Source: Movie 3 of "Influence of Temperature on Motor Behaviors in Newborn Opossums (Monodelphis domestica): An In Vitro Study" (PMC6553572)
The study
The authors use semi-intact in vitro preparations of newborn opossums, eject small volumes of cold, bath-temperature or hot physiologic solution toward the face, and watch the forelimbs or record triceps activity, to test whether temperature influences motor behavior.

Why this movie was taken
It is one of the example recordings from the forelimb observation experiments. It shows a postnatal day 1 (P1) preparation: eviscerated, decerebrated, pinned dorsal side up in a superfused bath at room temperature (22 or 25°C; not stated for this movie), with facial skin kept and forelimbs free to move. Liquid at 4°C (typically 0.1-0.3 ml) is ejected by hand from a syringe with an 18-G needle toward the snout; stimulation starts at the beginning of the movie. Single view through a surgical microscope, no fluorescent marker. Recording in these experiments was at 12.8 frames/s; the file contains repeated frames. No clock or scale bar; a newborn's head is about 4 mm long and 3.5 mm wide.

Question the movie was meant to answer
Do the forelimbs move after cold liquid is ejected toward the snout, and if so, how do the left and right limbs move relative to each other?

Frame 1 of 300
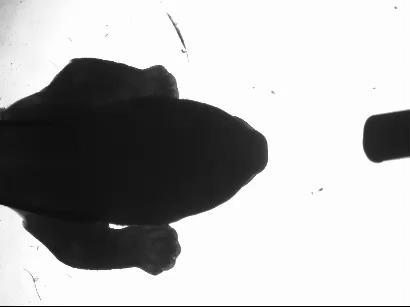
A newborn opossum is born with immature hindlimbs but working forelimbs, which in the living animal pull it to a nipple in alternating strokes. This P1 preparation keeps the parts needed to ask what can trigger that limb machinery: facial skin with its trigeminal innervation, the brainstem and spinal cord, and the muscles of two free forelimbs. Because it is decerebrated, any response must be organised by the remaining brainstem and cord, probably by trigeminal input reaching descending neurons that excite cervical motor circuits. The 4°C jet tests whether facial cooling can engage this path. The cold sensor is not identified here, and the jet also pushes on the skin, so touch could contribute.

The forelimbs appear to be in a resting posture: both are bent at the elbow and lie along the neck and head, with the paws pointing forward. The right paw (taking the view as unmirrored) rests beside the head with its short digits distinguishable, while the left paw is partly hidden against the head. The needle faces the snout from a little under a head's width away. Stimulation starts about now, but clear liquid is not visible, and one frame cannot establish whether the limbs are still.

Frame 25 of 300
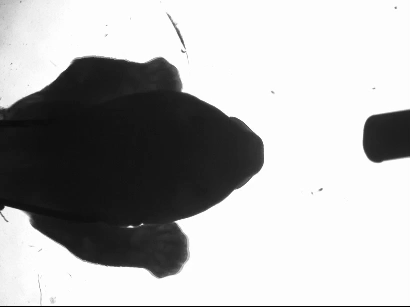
Both forelimbs have begun to move after an initial still period, consistent with facial input reaching the cervical motor circuits, though the jet's push may also contribute. Limbs and head hold their posture through about frame 12, while a suspended particle near the snout is already gone by frame 10, so fluid is probably moving first. The left limb then shows the largest early change: by frame 13 its paw has drawn back by about 0.2 mm (taking the head as 3.5 mm wide) and outward. The head shifts backward by about 0.1 mm and toward the left and stays there, which suggests neck or trunk contraction more than a passing push; in the paper's bath-temperature movie the jet moves the snout much less, and the snout returns.

The right elbow moves forward and inward by frame 16, and its paw swings away from the head with the digits spread by frame 19; the paw then partly returns inward while moving farther forward by frame 25. The left paw reverses as well, coming forward to slightly ahead of where it started. These reversals favour muscle activity, probably at shoulder and elbow, and both sides are engaged, but the small, overlapping movements do not yet show alternation. Cold and touch cannot be separated here, and repeated, blended frames make the latency imprecise.

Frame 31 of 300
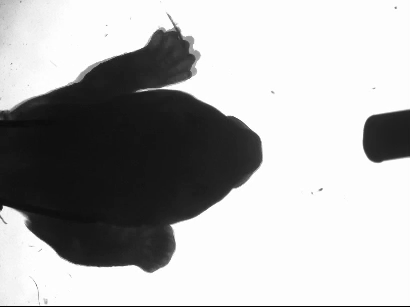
The two forelimbs now move in opposite directions, the first hint of left-right alternation. Both movements start between frames 25 and 28, too close together to say which side leads. The right elbow and paw draw backward as one bent unit, a short stroke of roughly 0.4 mm that slows by frame 31 but still far exceeds the small backward shift of the snout. The left paw has already lifted outward by frame 28 and keeps swinging, its elbow opening as the paw leaves the head, outward and forward, with the digits fanned. Left elbow and digit extensors are probably active, triceps among them, while right shoulder muscles pull that limb back.

Such opposition could come from cervical circuits in which commissural neurons couple the two sides, as in other vertebrate locomotor networks, though one out-of-phase movement does not establish a rhythm. The jet is an unlikely direct cause of this swing, because the left paw moves toward the needle side while particles near the snout stay put. Blended frames hide the exact peak of the extension.

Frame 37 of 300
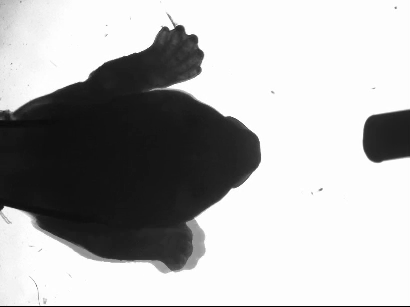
The right limb now reverses and swings forward while the left limb stays extended, so the two sides are offset in timing rather than simply moving in opposite directions. The right elbow and paw advance together, the outer contour of the limb drawing in toward the neck, and the paw moves faster toward frame 37. The left limb gains a little more reach by frame 34, then nearly stops with its digits still fanned.

The right side has probably switched from retractor to protractor drive at the shoulder, while left extensors either remain active or have just relaxed without yet being opposed. Recoil could contribute to the right limb's return, but its increasing speed favours active muscle. Nearby particles barely move and the snout shifts slightly backward, so neither flow nor body drift readily explains this forward swing. Left-right alternation would be better supported if the left limb now pulls back as the right reaches forward.

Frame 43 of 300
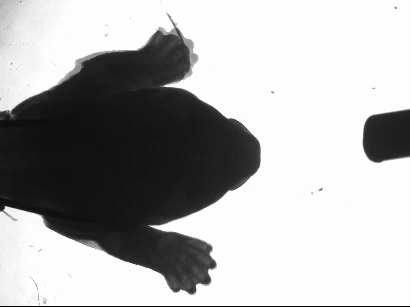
The limbs have now exchanged roles: the right limb reaches forward and outward as the left begins to pull back, so the test set in the last note is met and left-right alternation is better supported. The right limb moves first and fast, its elbow opening and its paw swinging clear of the head by frame 40, with the digits fully fanned by frame 43. The left elbow has only begun to shift backward by frame 40; the left paw clearly follows by frame 43, as the elbow bends and moves outward.

Right elbow and digit extensors have probably joined the shoulder protractors, while left extensor drive gives way to flexor and retractor drive. Commissural inhibition between cervical circuits could time this exchange, but passive recoil may contribute to the left limb's early return. Nearby particles stay in place, arguing against flow moving the limbs. This completes one exchange; further cycles are needed to show a sustained rhythm.

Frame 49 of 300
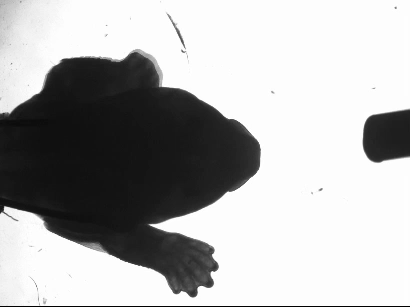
The left limb carries through its backward stroke while the right holds its forward reach, so the two sides now show the reverse of the arrangement seen when the right limb pulled back and the left extended. The left elbow and paw travel back together, fastest up to frame 46 and then slowing. The elbow stays sharply bent and the digits lose their fan, looking gathered or turned out of view.

Shoulder retractors probably drive most of this stroke with elbow flexors helping, although the slowing would also fit recoil from extension. On the right, the paw gains only slightly and its digits stay spread, suggesting continued extensor drive or slow relaxation. The snout and nearby particles remain still, so the limb is not being carried by body drift or flow.

In the living newborn, a pull on one side during reach on the other would suit climbing. A right pull with renewed left reach would begin a second cycle.

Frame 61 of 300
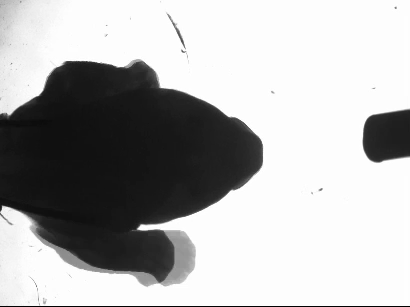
The right limb now starts its second pull while the left stays folded back, so half of the second-cycle test from the last note is met. The right paw holds its reach to about frame 53, barely retreats by frame 55, then withdraws quickly through frames 59 and 61. The digits lose their fan and gather as the elbow bends and moves backward and outward; blended positions make the speed only approximate.

Right extensor drive has probably given way to shoulder retractors with elbow and digit flexors. The held reach followed by quick withdrawal favours a new motor command over gradual relaxation. The snout shifts slightly forward as the limb goes back, perhaps as a reaction to the pull, which rules out backward body drift as the cause.

The left limb settles a little farther inward and does not yet reach, so both limbs are briefly flexed. The right also led the first exchange, so the left may simply lag; its extension would complete the test.

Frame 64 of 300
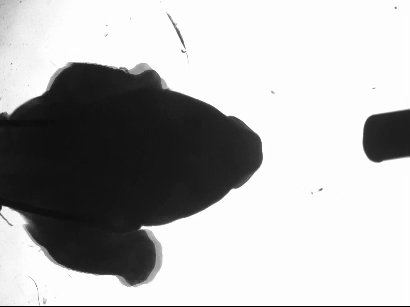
The left limb now begins to advance as the right pull nears its end, so the delayed half of the second-cycle test has started. The left elbow and paw shift forward together and slightly inward against the head, while the snout edges back, so body drift cannot account for the advance. The left elbow is still bent and its digits are not fanned, so this is early protraction, probably driven by shoulder muscles before triceps and other extensors join in; elastic recoil could also help.

On the right, the paw keeps retreating and the elbow moves farther back, but the smaller offset between the blended positions suggests the stroke is slowing. Right retractor drive may be waning or reaching its mechanical limit. Opposite movement is again visible, with the right side leading, as expected if commissural circuits release the left protractors during the right pull. A full left extension is still needed to complete the test.

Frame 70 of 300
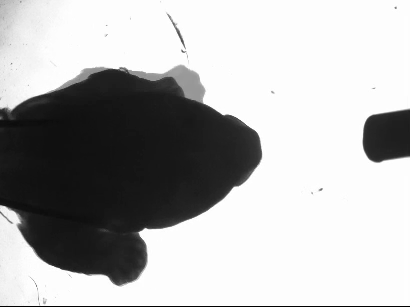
The left limb speeds up into its second forward reach as the right limb finishes its pull, so the second cycle is now largely in place. The left elbow and paw first creep forward and inward along the head through frame 67. By frame 70 the two blended positions lie far apart, and the leading paw has moved well forward and outward off the head.

This slow start followed by a fast swing makes elastic recoil alone less likely, since recoil should be strongest at release. More probably, left shoulder protractors begin the movement and elbow extensors such as triceps then join, although the elbow is not yet straight and no digit fan is clear.

The right limb edges back a little more, then nearly stops, bent and with its paw gathered, as if its retractors are now only holding. The left swing peaks in speed as the right pull ends, which fits alternation with a left-side lag, probably through commissural coupling.

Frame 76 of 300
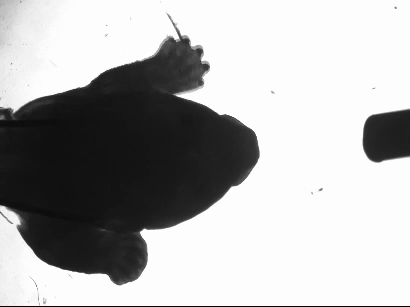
The left limb completes its second reach, which meets the two-cycle test: the right pull and left extension have now happened twice, starting together the first time and with the right clearly leading this time. Two cycles are better evidence for alternating drive than one exchange, though still too few to show a sustained rhythm.

By frame 73 the left elbow has opened and the paw has swung clear of the head with its digits spreading. Between frames 73 and 76 the swing slows and turns mainly outward, ending with a wide digit fan. Left elbow extensors, triceps probably among them, have likely joined the shoulder protractors, followed closely by digit extensors. The snout edges slightly backward during the reach, so body drift does not carry the paw forward.

The right limb stays bent with its paw gathered and shows no forward swing yet, so its flexed posture is either actively held or passively kept. In the first cycle the right swung forward while the left stayed extended; a repeat would begin a second exchange.

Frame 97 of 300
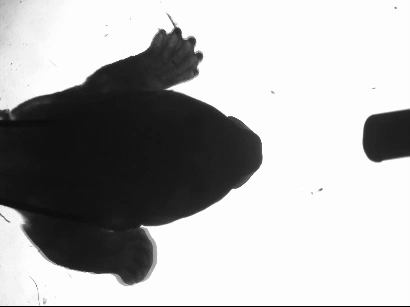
The motor output pauses, then the right limb begins to swing forward while the left is still extended, the sequence that opened the first exchange. Both limbs stay nearly still until about frame 83. The left paw then moves slowly outward and slightly back by frame 93 with its digits still widely fanned, probably through shoulder abduction or early retraction while the digit extensors remain active. It is not yet a pull, because the limb has not folded.

The right elbow and paw start forward around frame 93 and have gained only about 0.2 mm by frame 97, a hesitant start compared with the first cycle. The snout also shifts forward and slightly rightward, but less than the paw, so body motion explains only part of the swing.

The right side waited much longer after left extension than in the first cycle. The burst is therefore slowing or irregular, perhaps because facial drive is fading, though pauses may be normal in so immature a network. Right extension followed by a left pull would complete the second exchange.

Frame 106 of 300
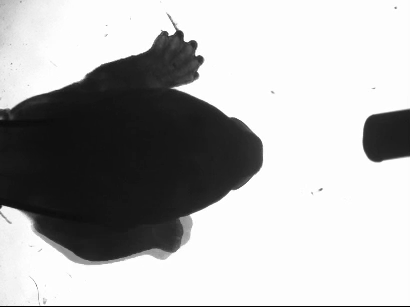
The right limb accelerates through its forward swing while the left holds its reach, so the second exchange is following the first one's order after a longer pause. The right elbow and paw hesitate near frame 100, having advanced only slightly, then gain more ground with each step to frame 106. As the paw moves forward it also swings inward against the head, and the limb's outer contour draws in toward the neck. The snout barely shifts, so the limb is moving under its own power.

Growing speed again favours active shoulder protraction over recoil. The elbow is still bent and the digits are not fanned, so triceps and digit extensors probably have yet to join strongly. The left paw keeps its fan and drifts slightly inward, partly with the body, so its retractors show no clear action. Right extension and a left pull are still needed to complete the exchange.

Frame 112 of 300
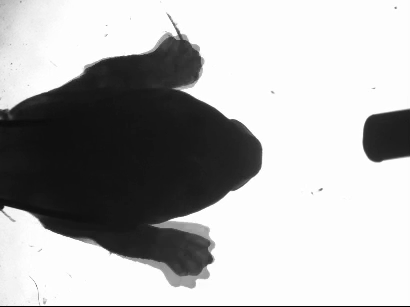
The right limb turns its forward swing into a full reach just as the left starts to let go of its extension, so the second exchange is nearly complete. Up to frame 109 the right paw only advances along the head. By frame 112 the elbow has opened and the paw has swung forward and outward, clear of the head, with its digits spreading. Right elbow extensors (probably including triceps) and digit extensors have likely joined the shoulder protractors, as in the first exchange.

The left elbow barely shifts by frame 109, then moves outward and slightly back by frame 112. The paw loses part of its wide fan and edges inward, though blending hides exact digit positions. Extensor drive is probably waning as flexors and retractors begin to act. This coincides with right extension, which fits reciprocal coupling surviving the pause. The snout moves only slightly, so body drift explains neither change. The left paw has not yet travelled backward, so its pull is only beginning.

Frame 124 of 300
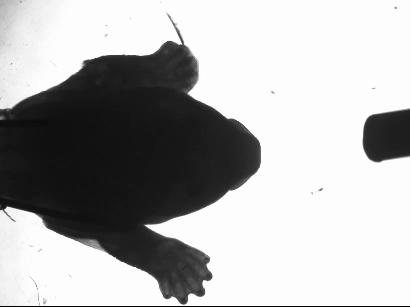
The right limb completes its second full reach while the left only partly folds, so the second exchange is repeated on the right but still unfinished on the left. The right paw swings outward quickly up to frame 116, ending clear of the head with every digit spread. It then only creeps farther outward through frame 124. This sustained fan suggests that elbow and digit extensors stay active, or relax slowly, after the fast phase of the swing.

The left elbow becomes more angular and moves slightly outward, while the paw loses its fan and edges inward and a little back, mostly by frame 118. The snout also shifts slightly backward, so body motion may explain part of that small retreat. The left side has probably dropped its extensor drive and begun elbow and digit flexion, without the strong shoulder retraction that followed in the first exchange. Release and retraction may therefore be separable steps, with the retractors delayed or more weakly recruited as the burst slows.

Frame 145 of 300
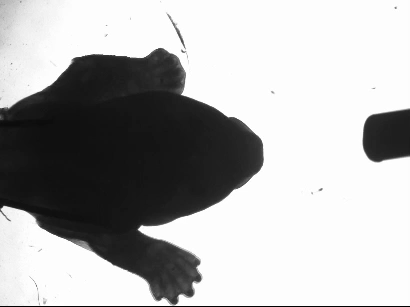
The left limb now carries out the pull that was missing from the second exchange, but slowly and weakly, while the right still holds most of its reach. The left elbow and paw shift back together in small steps, mostly between frames 124 and 135, by about 0.4 mm against roughly 1.2 mm for the first left pull, then almost stop. The limb keeps its bent shape and gathered digits, so this is probably shoulder retraction following the earlier release of the extensors, although slow recoil could look the same. The delayed pull supports release and retraction being separable steps.

The right limb also slips backward after about frame 131, with its elbow still fairly open and its digits fanned, perhaps because shoulder protractor drive is waning. It then flicks outward by about 0.2 mm between frames 142 and 145, the fastest movement of the late part of this interval. The fanned digits and abrupt start suggest a brief new burst of shoulder abductors or elbow extensors, so right-side drive has not yet gone. The snout edges forward meanwhile, so backward body drift does not explain either limb's retreat. With both limbs drifting back together and only the right flicking outward, alternation is less distinct, as expected if the burst is winding down.

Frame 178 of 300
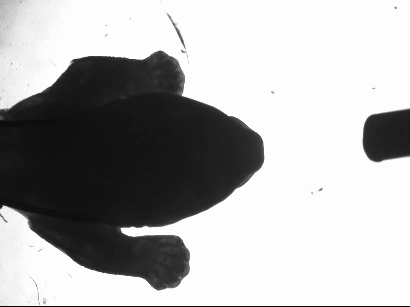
The right limb gives up its reach and folds back, a third withdrawal on that side but a slow and small one: its paw retreats only about 0.3 mm here, against nearly 1.9 mm in the second pull, and stops well forward of where that pull left it. The paw first holds its outward position, swings back in toward the head around frames 151-154, the quickest part of the movement, then retreats in smaller steps to frame 178. The elbow bends and moves outward and back, so the gap between forearm and head extends farther back. The digits keep part of their fan through about frame 156 and are mostly gathered by frame 167, so the limb slipped back before the digits closed.

Extensor drive to the right digits and elbow has probably ended, with flexors and retractors acting weakly. A movement that starts quickest, tapers and ends near the resting posture seen at the start would also fit passive relaxation, so a new motor command is less certain than in the second pull. The left limb stays folded with its paw gathered, shifting only slightly along with the head, so both sides are now flexed. The left reach that followed the earlier right pulls has not appeared, consistent with fading drive; a delayed reach would show that alternation persists.

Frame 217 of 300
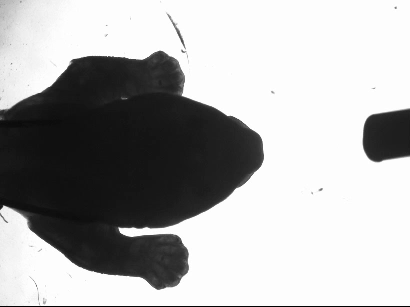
The forelimb motor output falls almost silent, and the left reach that followed the first two right pulls still does not appear. Both limbs keep their bent posture with the digits gathered. The right paw slips back only a trace, in gradual small steps, while the snout edges back and the head settles slightly toward the right, opening a sliver of space beside the left limb. With no reversal, elbow opening or digit fan, this looks like passive settling of muscle and body rather than a new command.

This quiet stretch already outlasts the pause after the second left reach, so the burst has probably ended, although a late restart remains possible. Descending excitation from the brief facial stimulus has probably dropped below what the cervical circuits need to keep cycling; sensory adaptation or rewarming of the skin could contribute. Low-level muscle tone cannot be excluded without a triceps recording.

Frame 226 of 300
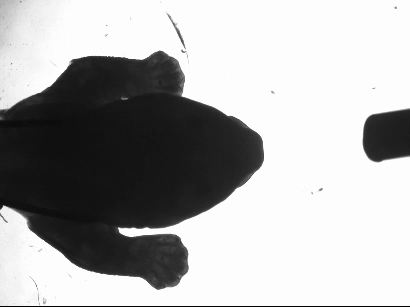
The forelimb circuits stay quiet, and the body's slow settling is down to a trace. Both elbows stay bent, the digits stay gathered, and the gap between the right forearm and the head keeps its shape. The right paw's shift is too small to count as a movement, and the snout moves forward by no more than a few hundredths of a millimetre, about undoing its earlier backward settling.

The left reach that would continue the alternation is still missing, which slightly strengthens the view that the burst has ended, though this is a short interval and a late restart remains possible. The limbs have probably reached a balance between passive tissue tension and whatever muscle tone remains. A still limb does not prove silent motor neurons: weak or balanced activity in flexors and extensors could hold the same posture, and the facial afferents could still be firing without driving the cervical circuits to cycle.

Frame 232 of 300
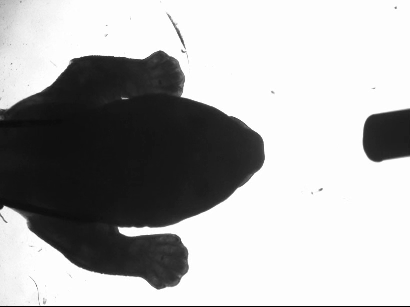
The forelimb circuits still produce no visible stroke: both elbows stay bent, the digits stay gathered, and the left reach remains absent. The body instead makes a minute twitch-like shift: the snout jumps forward by about 0.02 mm between frames 227 and 229 and the sliver beside the left limb briefly widens, then most of the shift reverses by frame 232 while the limbs keep their shape. A weak neck or trunk contraction fits the brief rise and return, but bath flow could do the same, and the movement is too small to decide between them.

Because the limbs do not reach or fold, the shift is not evidence of renewed protractor or triceps drive. The end of the burst therefore remains the likelier reading, with any remaining descending excitation too weak to restart the alternation. This short interval adds little, and a late restart is still possible.

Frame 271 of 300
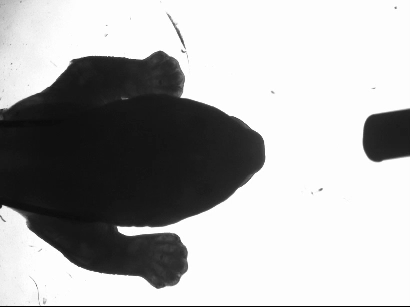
The forelimb circuits stay quiet through another long interval: both elbows remain bent, the digits gathered, and the left reach never appears. The quiet since the right limb folded, at about frame 178, is now roughly five times the pause after the second left reach, so a slow cycle is an increasingly poor explanation and an ended burst a better one.

The body still settles by a trace. The snout creeps forward, and the head shifts slightly toward the left, narrowing the sliver beside the left forearm that had opened during the earlier rightward settling. The right paw slips minutely back and inward without changing shape. Such gradual drift fits relaxing tissue or faint trunk tone, not a stroke.

Descending drive has probably stayed below what the cervical circuits need to cycle. Fatigue of these immature circuits or muscles is another possibility; a second cold stimulus that restarted alternation would argue against it.

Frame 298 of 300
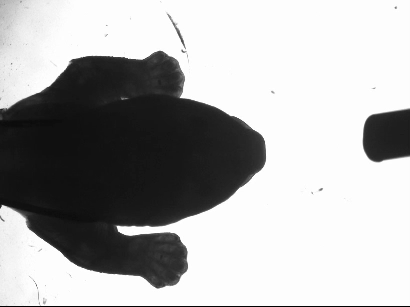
The forelimb circuits stay quiet to the end of the recording: both elbows remain bent, the digits stay gathered, and the left reach that would have followed the third right withdrawal never comes. The snout creeps forward by a trace while both limbs keep their shape, so this is most simply passive settling, with weak trunk tone as an alternative.

The movie therefore shows a finite burst. After the cold jet the two forelimbs moved in opposition, starting together and then with the right leading, through one brisk exchange and a slower, weaker second one, and the burst ended with both limbs flexed. This fits a brief facial input that excites coupled cervical circuits without keeping them cycling, although fading drive, sensory adaptation and fatigue remain indistinguishable.

In the paper's bath-temperature movie the limbs make no stroke, although bubbles sweep past the left paw, which argues against fluid motion alone. Pressing the snout of such preparations evokes synchronous, non-rhythmic triceps contractions (PMC4746123), unlike the alternation here. Cold is therefore the better candidate, but one trial of each, with unmatched jet force, cannot prove it or exclude spontaneous movement.

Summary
The newborn's brainstem and spinal cord, isolated from higher brain centres, can move the forelimbs in opposition, probably through trigeminal input that excites descending neurons and left-right coupled cervical circuits. Both limbs start bent beside the head and hold still through about frame 12. The left paw then draws back slightly and the head retracts by about 0.1 mm, and small movements with reversals follow on both sides by frame 25. From frames 25-28 the right limb pulls back as the left reaches, starting together, and the two exchange roles by frames 43-49 with the right leading. A second, much larger right pull and left reach follow (frames 53-76). After a pause, the right limb reaches again (frames 93-124), but the left pull is weak and late (mostly frames 124-135). The right paw slips back, flicks outward near frame 145, swings in around frames 151-154 and tapers to a folded posture by about frame 178, with no left reach after it. Both limbs then stay flexed through frame 298 apart from slight settling. The movement is therefore a finite, slowing burst; fading drive, sensory adaptation and fatigue remain possible reasons for its end. Repeated frames prevent exact timing in seconds.

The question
Yes, the forelimbs move after the ejection starts, and the left and right mostly alternate. Frames 25-49 show this best: right pull with left reach, then the reverse. Frames 53-76 repeat the right pull and left reach, and frames 93-124 show the right reach again. The alternation is not strict: one limb often holds its posture while the other moves, and both drift back together around frames 131-142. The movie answers the question clearly for movement and for brief alternation, but only partly for a sustained rhythm. Alone it does not show that cold was the cause, since the liquid is never seen. The paper's bath-temperature movie helps: the limbs make no stroke there although bubbles sweep past a paw. Snout pressure in other work evokes synchronous, non-rhythmic triceps contractions rather than alternation (PMC4746123). Jet force was not matched in these single trials, so touch and spontaneous activity are less likely but not excluded.

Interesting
1. The digits fan during reaches (frames 49, 97) and gather during pulls, which could be a built-in reach-and-grasp pattern for climbing. The association is clear; active grasping is less certain, since passive tendon effects could link wrist and digits. Paired digit extensor and flexor recordings, or passive limb movement after neuromuscular block, would test this.

2. The burst slows: right pulls begin near frames 25-28 and 53-55, but the third withdrawal starts as a slow slip after about frame 131. Its total paw retreat is about 0.6 mm, against nearly 1.9 mm in the second pull. Drive may fade before the circuits stop. The slowing is clear, its cause unknown. Recording cervical ventral roots during a second ejection could separate circuit failure from muscle fatigue.

3. The left paw shows the first clear movement, yet the right limb leads the later exchanges, and the left pull weakens first: its extension is released (frames 112-118) well before it retracts, and by only about 0.4 mm against 1.2 mm the first time. This could mean side bias and separately controlled extensors and retractors. I am moderately sure of the pattern, but one trial cannot establish a bias. Jets aimed at each side, with bilateral triceps and shoulder retractor recordings, would test both.

